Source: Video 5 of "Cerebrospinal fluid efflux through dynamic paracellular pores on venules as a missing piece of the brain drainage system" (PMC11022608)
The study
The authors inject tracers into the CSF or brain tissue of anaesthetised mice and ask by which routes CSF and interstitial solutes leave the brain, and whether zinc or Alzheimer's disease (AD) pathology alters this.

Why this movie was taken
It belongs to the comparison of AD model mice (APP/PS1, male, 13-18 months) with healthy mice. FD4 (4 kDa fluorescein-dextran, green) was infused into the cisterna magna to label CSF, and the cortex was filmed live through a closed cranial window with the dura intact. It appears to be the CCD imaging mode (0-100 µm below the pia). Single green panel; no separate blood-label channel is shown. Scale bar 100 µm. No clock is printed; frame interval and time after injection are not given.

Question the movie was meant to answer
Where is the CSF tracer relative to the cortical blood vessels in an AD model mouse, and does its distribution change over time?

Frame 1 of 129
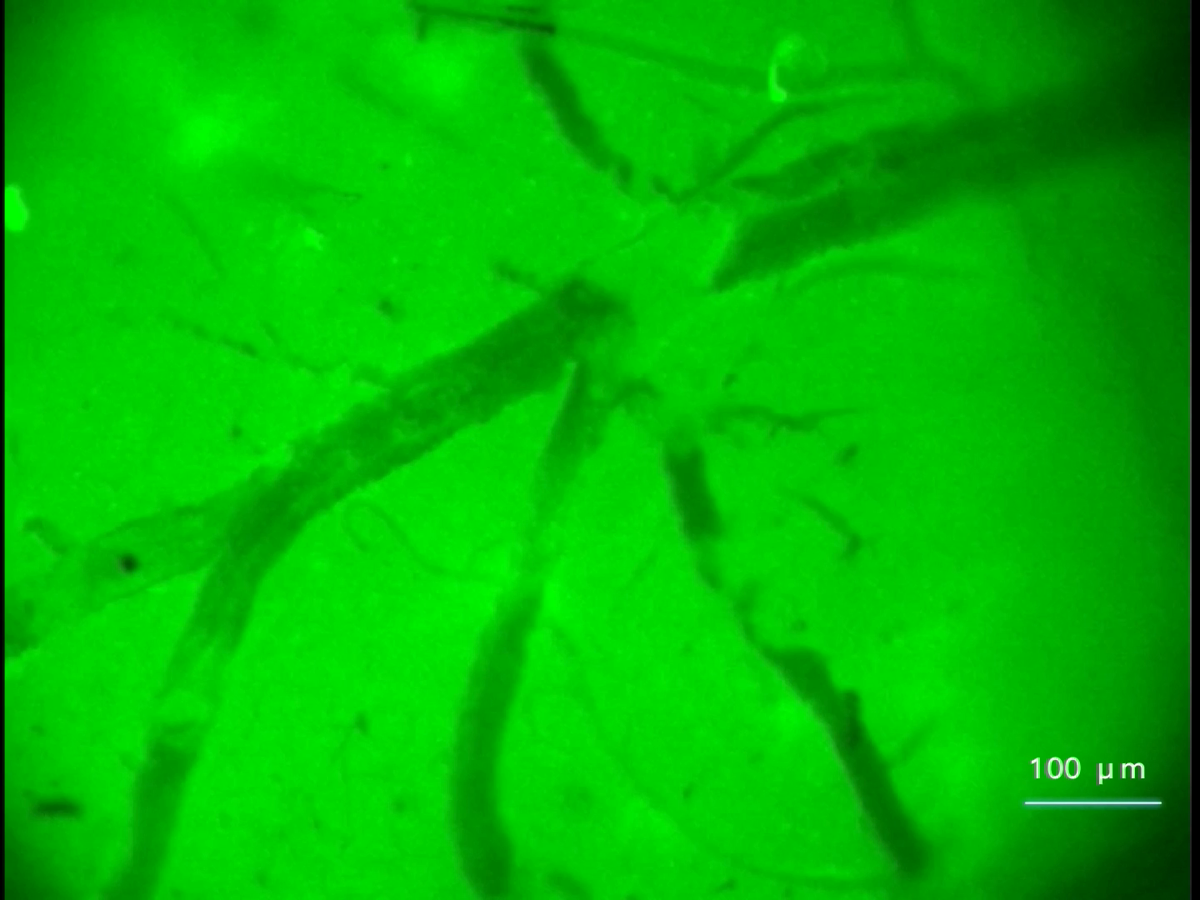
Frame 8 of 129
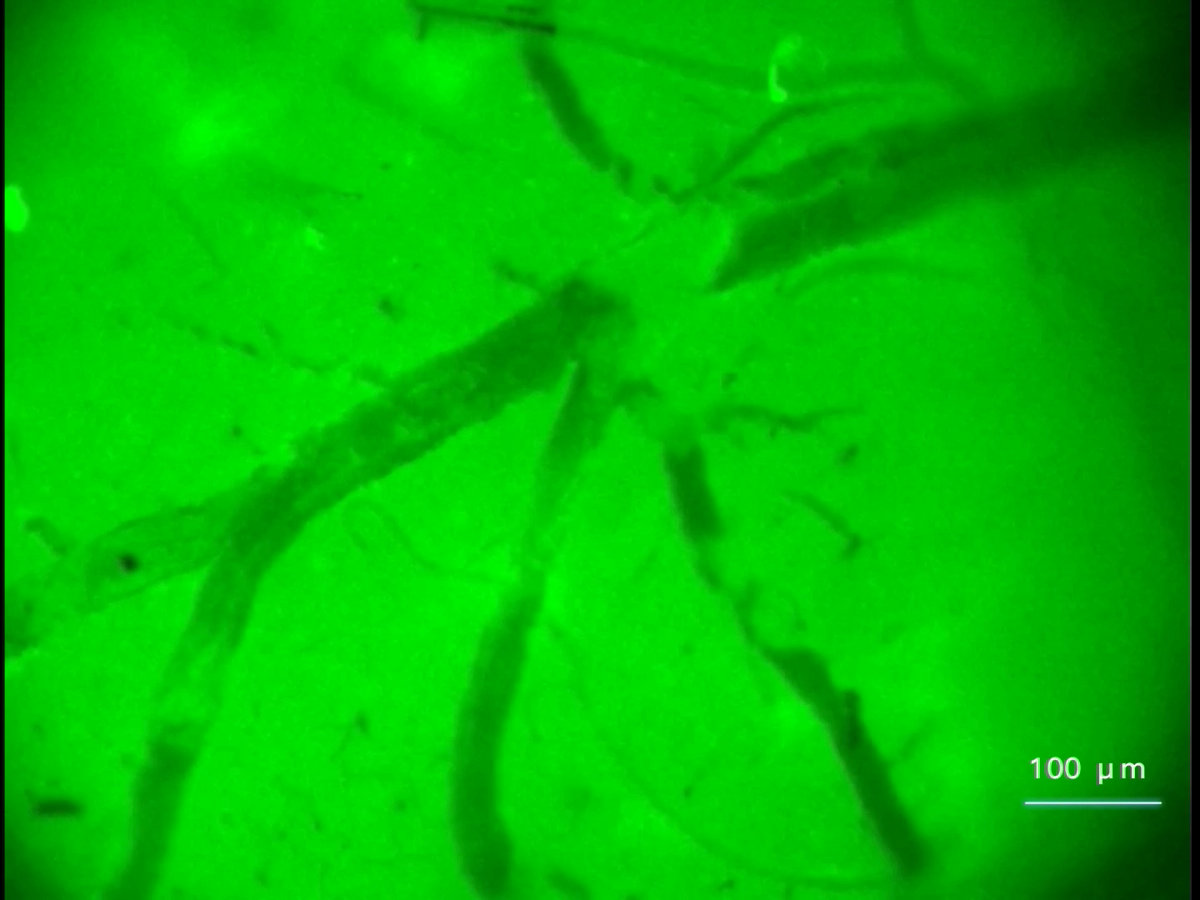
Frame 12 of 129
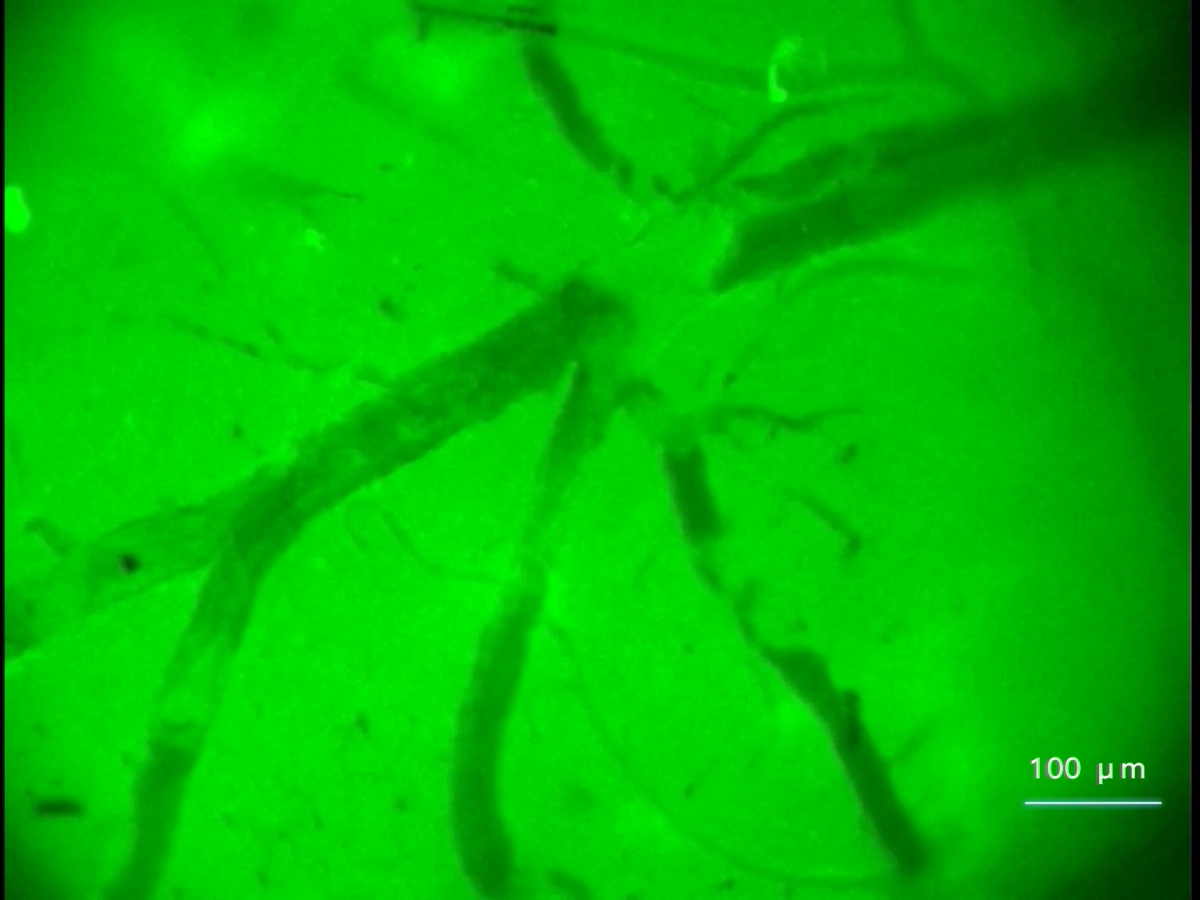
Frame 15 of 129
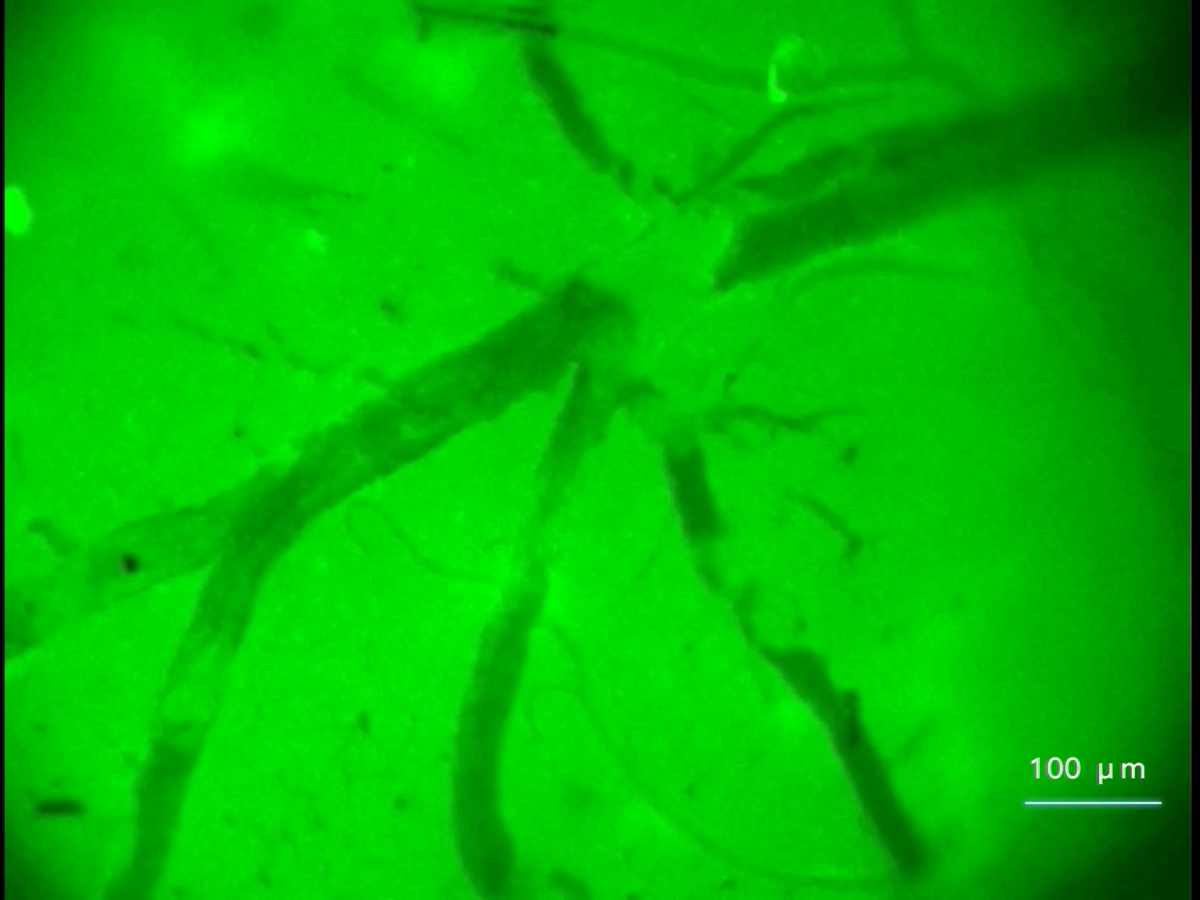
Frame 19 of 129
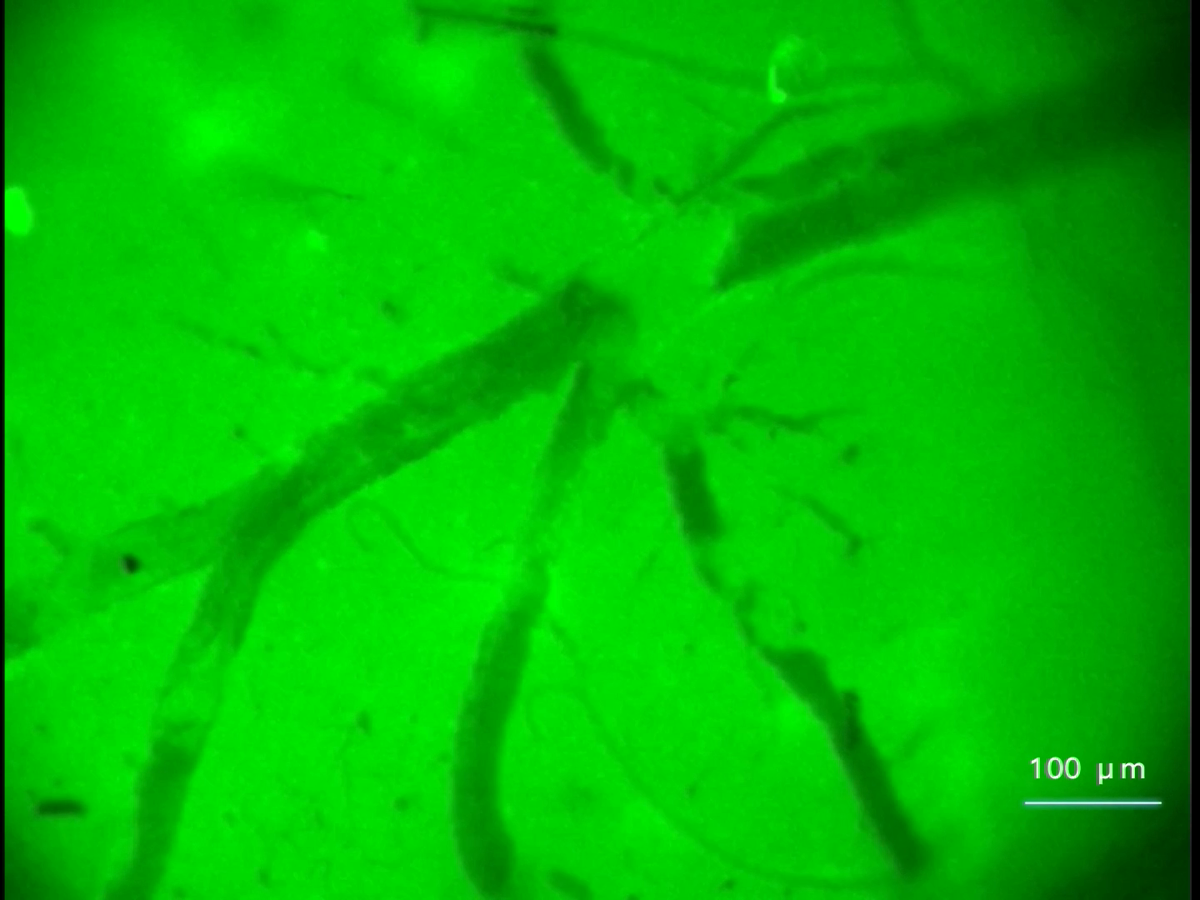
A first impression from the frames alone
Venule-like blood creeps in one direction, faster in the core than at the margins. Seen: trunk core patches move about 35 µm toward the confluence, its margins about 23 µm and the middle branch about 20 µm, while upper-vessel texture moves away from the confluence. Early steps are close to 2 µm per new image and fall by about frame 40. The patches keep their identity between images, so this is trackable low-speed transport. A core faster than the margin fits tube flow. The drainage pattern suggests veins. Strong slowing is probable but depends on the unknown frame interval. Such slowing would matter because it could make the tracer pattern a feature of failing perfusion rather than of AD or normal CSF drainage.

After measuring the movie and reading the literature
Vein blood nearly stopped while tracer was filmed
In one movie of an Alzheimer-model mouse, blood in a cortical vein creeps in one direction by about a thousandth of a millimetre per image, faster in the middle than at the edges, so the tracer pattern was very probably filmed during a near-stop of blood flow; the real speed cannot be stated because the movie has no clock.

Two decisive tests could not be run: the movie has no clock, so absolute speed is unknown, and there is no healthy animal with similarly slow flow.

What is seen is solid within one vessel network. Only 36 images are distinct. Patches in a vessel about 55 µm wide travel toward a confluence: all 9 core bands moved 28-40 µm and all 6 margin bands 17-26 µm, with a graded profile. A second, independent test found displacement growing over one to three images in both trunk boxes, and motion away from the confluence in the upper vessel. Tissue and a stationary branch showed none. The middle branch is too faint for a firm distance.

The first reader's slowing is only part of the story. Core steps fall from 1.5 to 0.6 µm per image, then recover to 1.1. The dip follows one brief tissue excursion; a breathing link is a guess.

The other movies narrow the claim. In Video 6, the same field, the trunk is unbroken and nothing can be tracked in its trunk or upper vessel. Videos 1, 3 and 4 are also negative, but these lumens have little texture, so fast and featureless slow blood cannot be separated. Video 7 does show trackable motion, about 6.6-8.5 µm per image in 3 of 3 downstream boxes, five to eight times larger. Its genotype is not given. Slow lumen motion is therefore seen in 2 of 6 movies measured, and nothing ties it to AD.

Why think the flow abnormal? Cortical venules normally run near 2.4 mm/s. Matching that would need about 2,400 images per second, implausible for the CCD named in Methods. This is inference, not measurement. A faster core is ordinary tube flow, and converging branches suggest a vein.

The source paper is the nearest known result. It already says tracer in Videos 5 and 6 may linger because of a temporary disruption of blood flow, later recovered. Figs 1, 2 and 4 were viewed; Fig. 1E appears to show this field and Fig. 4F part of it, without blood speed. What remains new is the measured direction, profile and transient dip.

The useful point is a caution. Retained tracer attributed to viscous Aβ-rich CSF was filmed while blood had nearly stopped. Which caused which is untested; window pressure, infusion, anaesthesia, clot and disease all remain open. Timestamps, physiology and line scans in both genotypes would decide.

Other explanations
1. Ordinary speed filmed at kilohertz rate: about 4%. Would explain small steps; the named CCD argues against. Not excluded by measurement, as timestamps are missing.
2. Drift or tissue deformation: about 2%. Tissue shift returns to zero; trunk displacement accumulates.
3. Aliasing of fast flow: about 3%. Patches persist and displacement grows with lag 1-3.
4. Tracer creeping in a perivascular space: about 6%. Motion peaks in the lumen centre, not at its wall, though depth is unresolved in this widefield view.
Cause of the slowing (judgement only, untested): compression at the confluence by window, brain or CSF pressure, anaesthesia or systemic failure, clot or aggregates, AD-related change. None can be ranked firmly. Breathing-linked modulation is possible, but only 1 excursion occurs in this movie.

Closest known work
Nearest: PMC11022608, the source (opened): already suggests disrupted then recovered flow in this field. Left as new: measured direction, core-to-margin profile, per-image steps, transient dip, and slow lumen motion also in Video 7.
PMC10362155 (opened): normal mouse cortical venules average 2.4 mm/s; no stasis in the passages read.
PMC9191662 (opened, passages): radial velocity profiles by kilohertz imaging of mouse cortical vessels; the type of measurement is known, at normal flow.
PMC3074458 (opened, passages): closed window and venules recognised by converging flow, recording at 150 frames/s for speeds up to 8 mm/s.
PMC3118350 (opened, passages): raised pial venular resistance in cerebral malaria; different disease.
PMC7303150, PMC11710454 (not opened, search openings only): stalled capillaries in APP/PS1 mice; a different vessel class from this 55 µm vessel.

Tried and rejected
Monotonic slowing: rejected, speed partly recovers. Drift: rejected. Trunk narrowing: not found, 53-59 µm in both Videos 5 and 6. Uniqueness to Video 5: rejected, Video 7 also moves trackably. Generality across AD movies: not supported, Video 4 and Video 6 negative, with weak texture. Middle-branch distance of 20 µm: not firmly reproduced. Frame interval from breathing or heartbeat: no reliable clock. Earlier texture boxes: the Video 6 tissue box was contaminated by arrows, again in one box of a check. Video 7 lag-3 values disagree with lags 1-2 in two of three boxes, and its two upstream boxes are incoherent.

